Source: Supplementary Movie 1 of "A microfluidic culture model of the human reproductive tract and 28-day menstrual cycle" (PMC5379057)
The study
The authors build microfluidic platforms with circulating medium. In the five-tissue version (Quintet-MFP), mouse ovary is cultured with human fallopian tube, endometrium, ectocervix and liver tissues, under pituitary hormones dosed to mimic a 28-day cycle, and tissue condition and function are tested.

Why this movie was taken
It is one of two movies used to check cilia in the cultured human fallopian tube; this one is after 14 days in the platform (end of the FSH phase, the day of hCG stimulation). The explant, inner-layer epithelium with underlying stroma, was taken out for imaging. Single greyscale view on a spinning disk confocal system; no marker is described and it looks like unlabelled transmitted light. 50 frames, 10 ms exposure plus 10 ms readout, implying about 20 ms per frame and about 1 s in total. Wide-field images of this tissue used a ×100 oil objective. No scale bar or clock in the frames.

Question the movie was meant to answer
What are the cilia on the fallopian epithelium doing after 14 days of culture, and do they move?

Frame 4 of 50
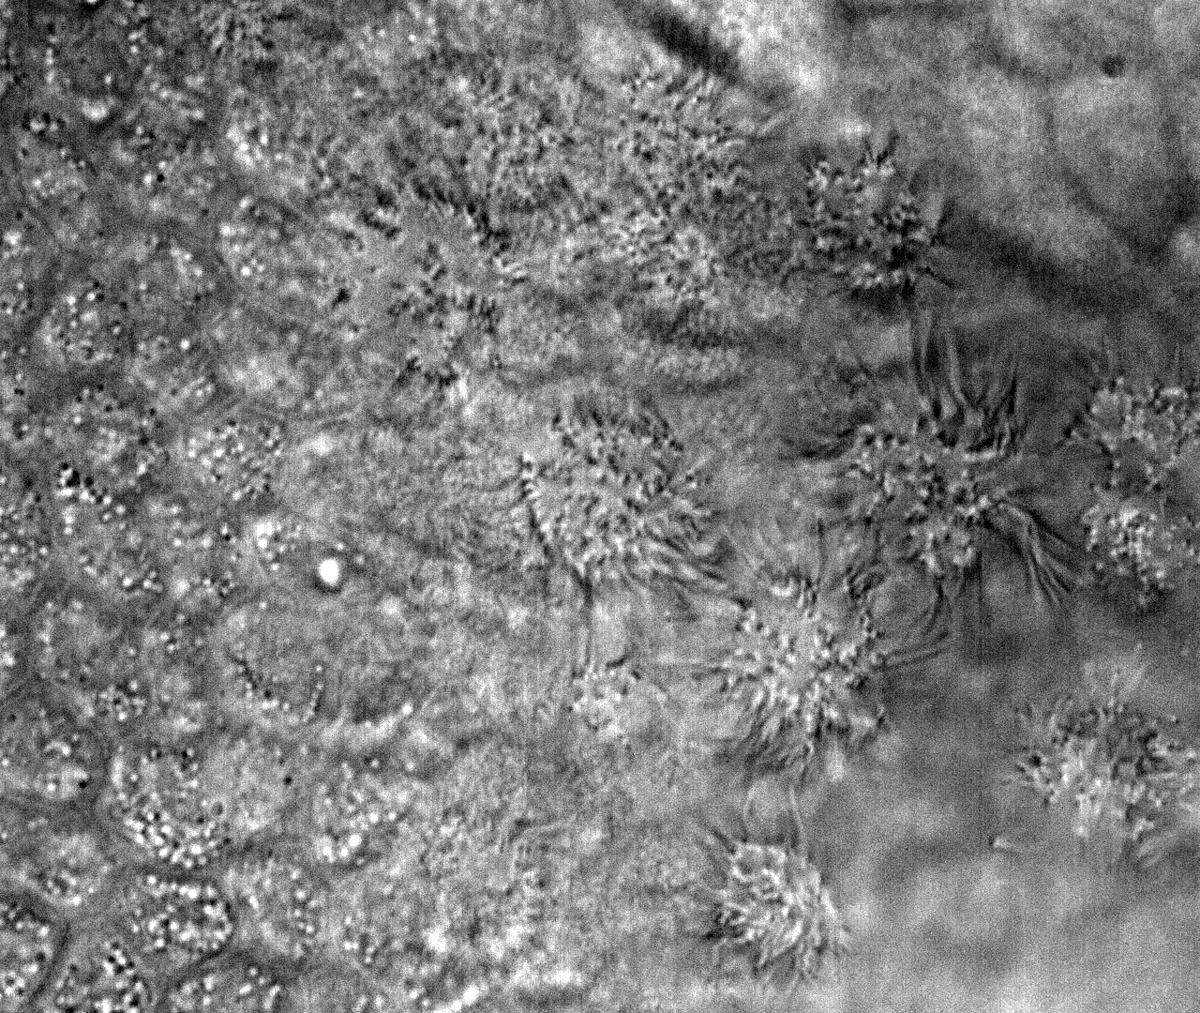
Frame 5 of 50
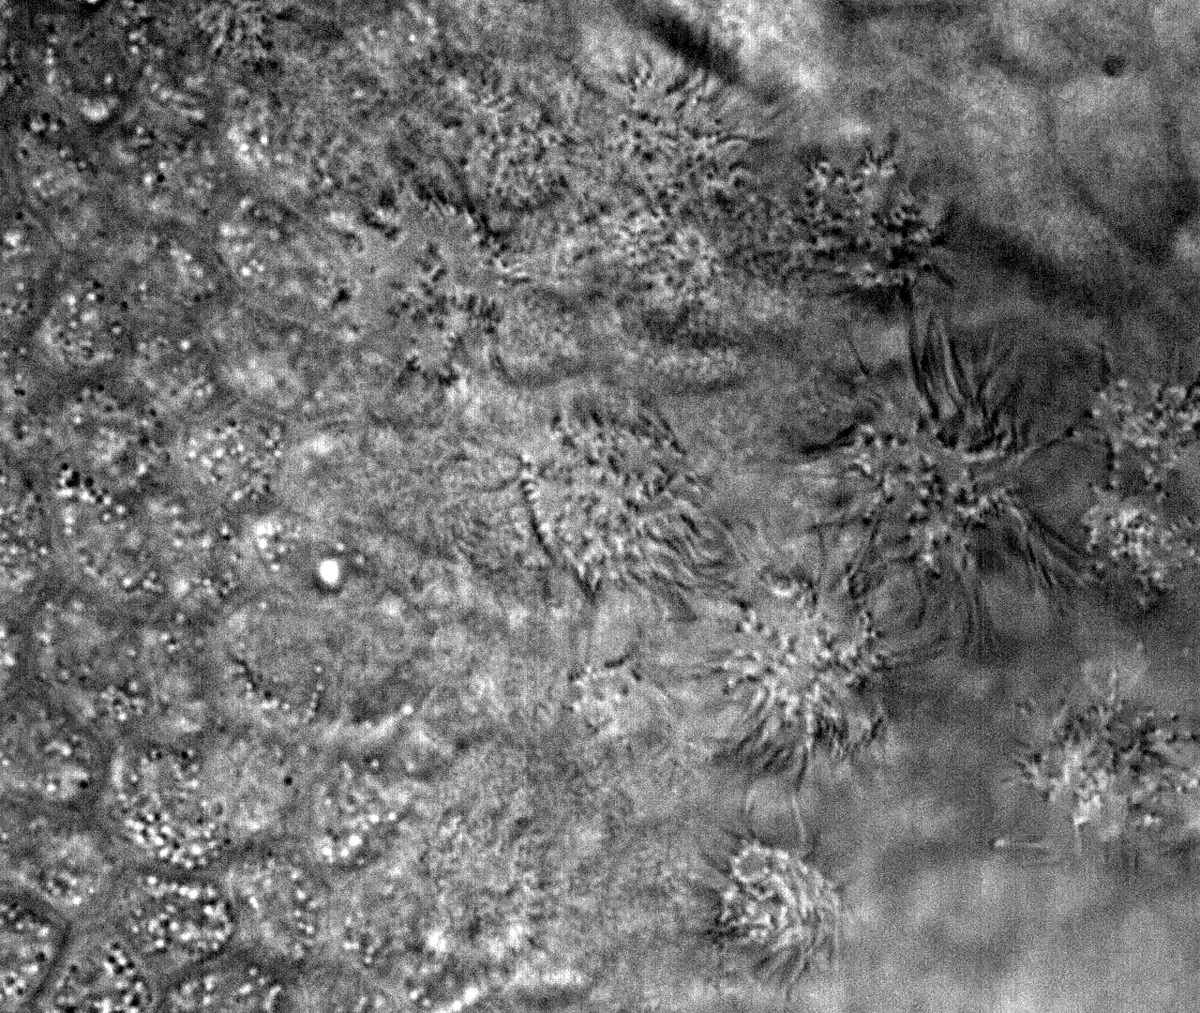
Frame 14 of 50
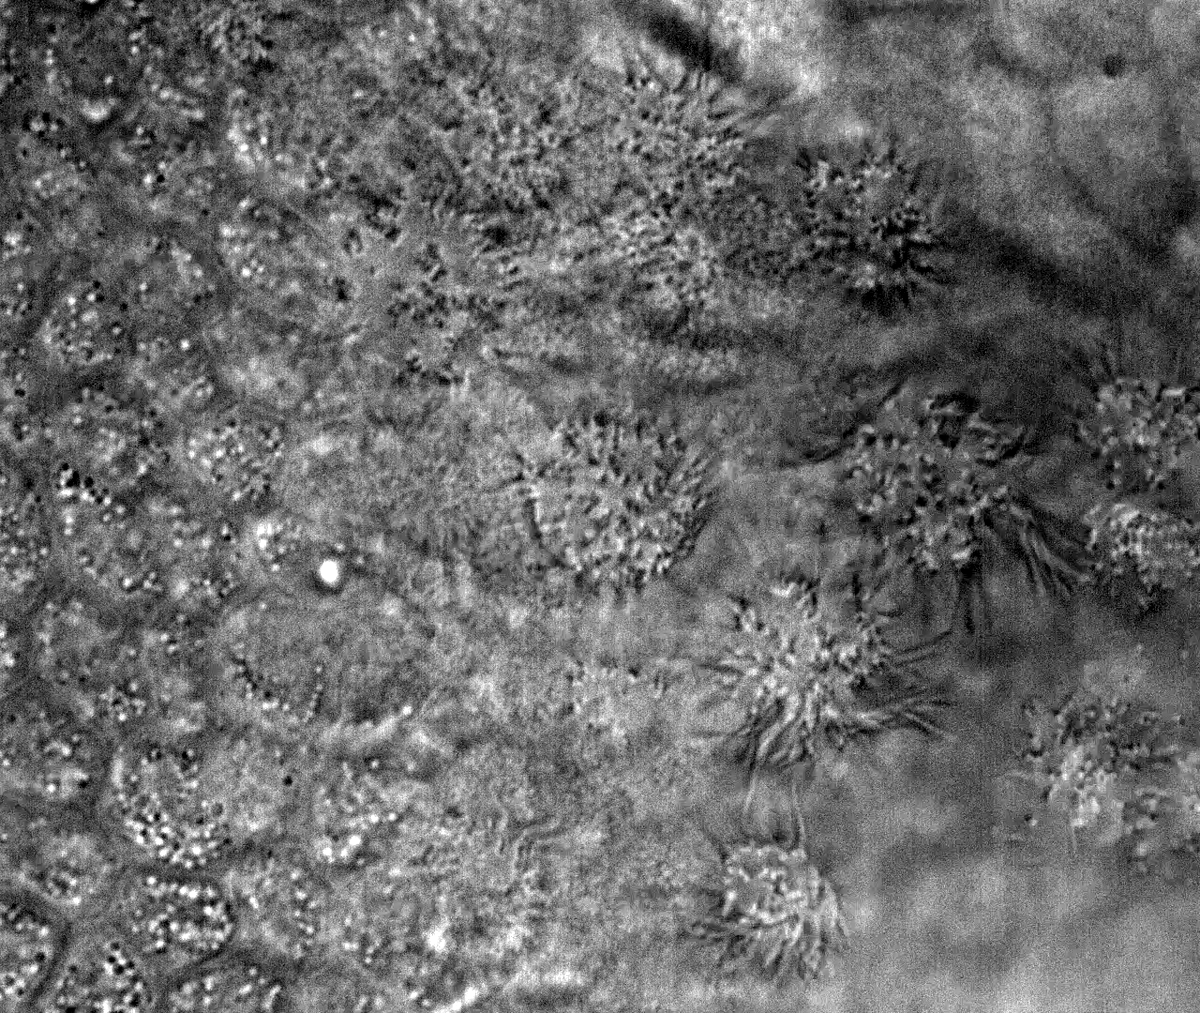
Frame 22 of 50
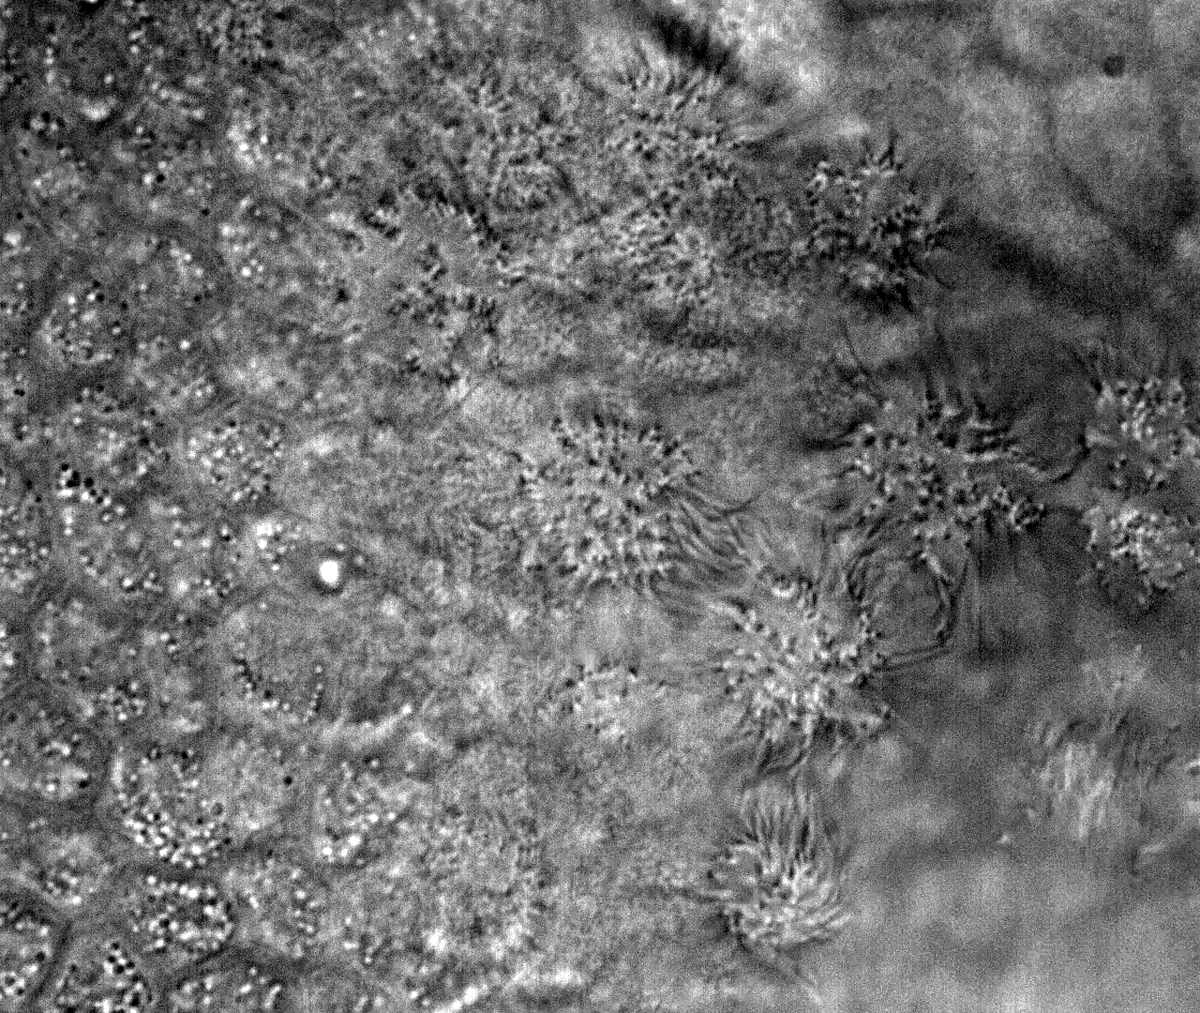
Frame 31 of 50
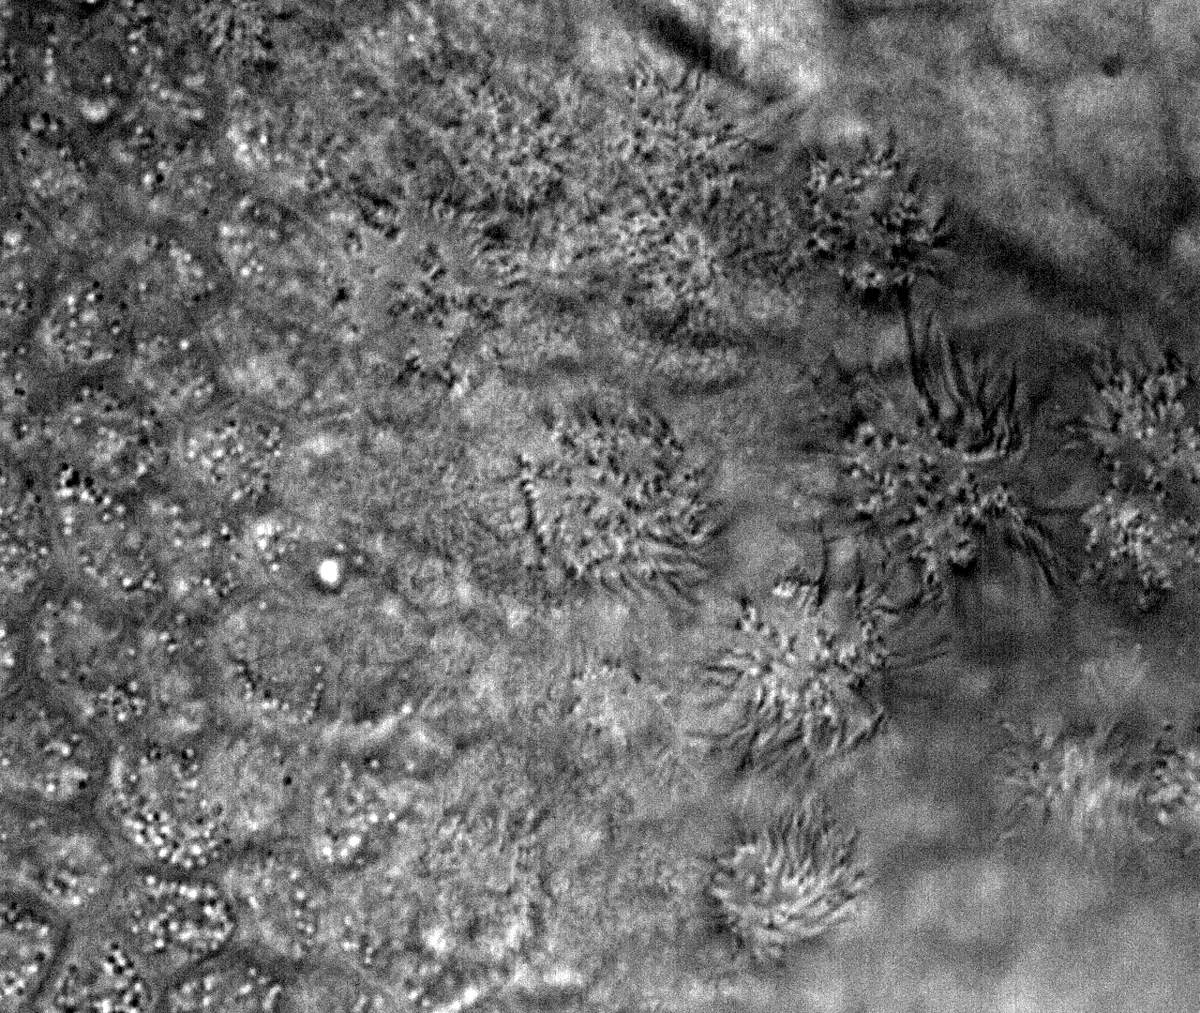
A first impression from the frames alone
Two sectors of one cell seem to run at different periods. Seen in frames: on the edge of the splayed cell facing the gap, a bright cluster of shafts, often with a straight dark rod beside it, is present at about frames 4-14, largely absent at 16-20, present again at about 22-34, absent at 37-41, and back from about 43-45. That is a cycle of roughly 18-21 frames (about 370-420 ms if frames are 20 ms apart). The sideways bundle on the same cell returns every 13-14 frames. My notes gave only the faster rhythm. Inference: cilia sharing one cytoplasm, and so broadly the same ATP and calcium, would not be expected to keep different periods unless local load, contact with neighbouring shafts, structure or signalling differs. The slow sector sits where shafts of three cells crowd, so extra drag is a good candidate. The slow cycle is seen only about two and a half times, and the cluster could belong to an overlapping cell.

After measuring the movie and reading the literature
One ciliated cell seems to beat at several rhythms
In cultured human fallopian tube, one tuft of cilia (1 of the 6 measured in this movie) swings about every 13 frames on one side and about every 20 frames where it faces its neighbours, but no membrane marker proves that all these cilia belong to one cell and the cause was not tested.

Two things could not be tested here: whether every shaft belongs to one cell (no membrane marker), and why the rhythms differ (no load or calcium measurement). What is seen is narrower. In one splayed tuft, a sideways bundle repeats every 13.2, 12.9 and 12.8 frames, while a dark rod on the side facing its neighbours swings with intervals of 17.9, 20.4 and 21.7 frames. A 13-frame rhythm explains little of the rod and a 20-frame rhythm little of the bundle, and the difference holds in two overlapping time windows. Drift and lamp flicker do not explain it. The first reader's observation is confirmed, with corrections: the bright spot is nearly constant, the rod is what cycles, and the tuft has a spread of periods from 13 to 20 frames.

How unusual is it? By one sector test, four of six tufts in this movie differ more than 1.3-fold, one of them through a single doubtful sector near 26 frames; two are uniform. In the second movie three of eleven exceed 1.3-fold, two through such doubtful sectors and one possibly two cells; seven stay within 1.08. So uneven tufts are not unique, and uniform ones show that the method can return a single rhythm.

Ownership is partly supported. The rod points at this tuft's centre within 12.6 degrees, against 39.5 and 72.4 for its neighbours, and the left sector, at 14.5 frames, points there within 15.5. The axis test cannot place the 13-frame bundle. The safest within-cell contrast is therefore 14.5 against 19.6 frames.

The best explanation is local hindrance: the rod creeps, snaps back in one or two frames and waits, for 6 frames once and 10 the next time, and viscous load slows isolated tracheal cilia from 4.9 to 3.0 Hz. But contact-facing sectors are the slowest in only two of six tufts; three touching or free sides elsewhere, and a free sector of this tuft at 17.8 frames, go against a simple contact rule. Irregular beating is also open: with 20-25% cycle jitter, a single clock would give so slow a sector with chance 0.10-0.33.

The source paper reports only that beating persisted and shows a still of what appears to be this field; its supplement has nothing on cilia. The nearest result, in zebrafish nose, finds frequency patches but suggests that one cell's cilia share a frequency; mouse oviduct has patches between areas. What is left as new is a possible split within one human cell, in one tuft, awaiting a membrane marker and a longer recording.

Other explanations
1. Some sectors are another cell's shafts. For: tufts overlap, no membrane marker; the axis test cannot assign the 13-frame side bundle (36.5 degrees to A, 36.4 to C) or the lower sector (A 17.2, B 13.4), is weak for the whole gap fan (A 26.5, B 40.3), and the 15.9 patch points about equally to A and B (19.4, 23.6). Neighbouring patches of shared period (14.4-14.5; 15.9) could be one cell's shafts. Against: the rod and the left sector both point to A. A hidden fourth cell is not excluded. About 27%.
2. Irregular or held beats rather than a second stable frequency. For: 2.5 cycles; intervals 18-22; dwell 6 and 10; at 20-25% cycle jitter a single clock gives this with chance 0.10-0.33. Against: neither window gives 13; the side bundle varies by about 2%. About 18%.
3. Intrinsic differences between cilia (length, structure) or local signalling. Fits F's slow free side; untested. About 9%.
4. Flicker, drift, splice or aliasing. Against: checks. About 1%.

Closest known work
Nearest: PMC9940908 (opened by passages): zebrafish nose; frequency patches across an epithelium, data suggesting that cilia of one cell beat at a similar frequency, frequency falling with viscosity. Left as new: a possible split inside one human fallopian tuft, in 1 tuft.
PMC4538602 (opened by passages): mouse oviduct; neighbouring areas beat at distinct frequencies. Same organ; not resolved within a cell.
PMC6197291 (opened by passages): isolated mouse tracheal cilia slow in viscous medium; single cilia, no contact.
PMC9680496 (opened by section): coupling between cilia; no within-cell split in the section read.
PMC9178357, PMC4518617: frequency methods, no within-cell split in what I read. PMC6467870: no match for my terms.
PMC10394421 (abstract only): frequency mapping tool.

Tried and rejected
Flicker or timing artefact and drift. The bright spot as the cycling object. Raw spectral-peak map, contaminated by harmonics at 7-8 frames; replaced by two-harmonic fits. Mean intensity of the side bundle; PC1 used. Near 2:3 ratio of 13.1 and 19.6 not claimed: too few cycles. 'Most tufts in this movie are uniform' withdrawn: only D and E of 6 are, C in 5 of 6 sectors. General 'contact slows cilia' narrowed after C, D, F and A's own free sector went against it. Axis test is uninformative for the side bundle and lower sector.

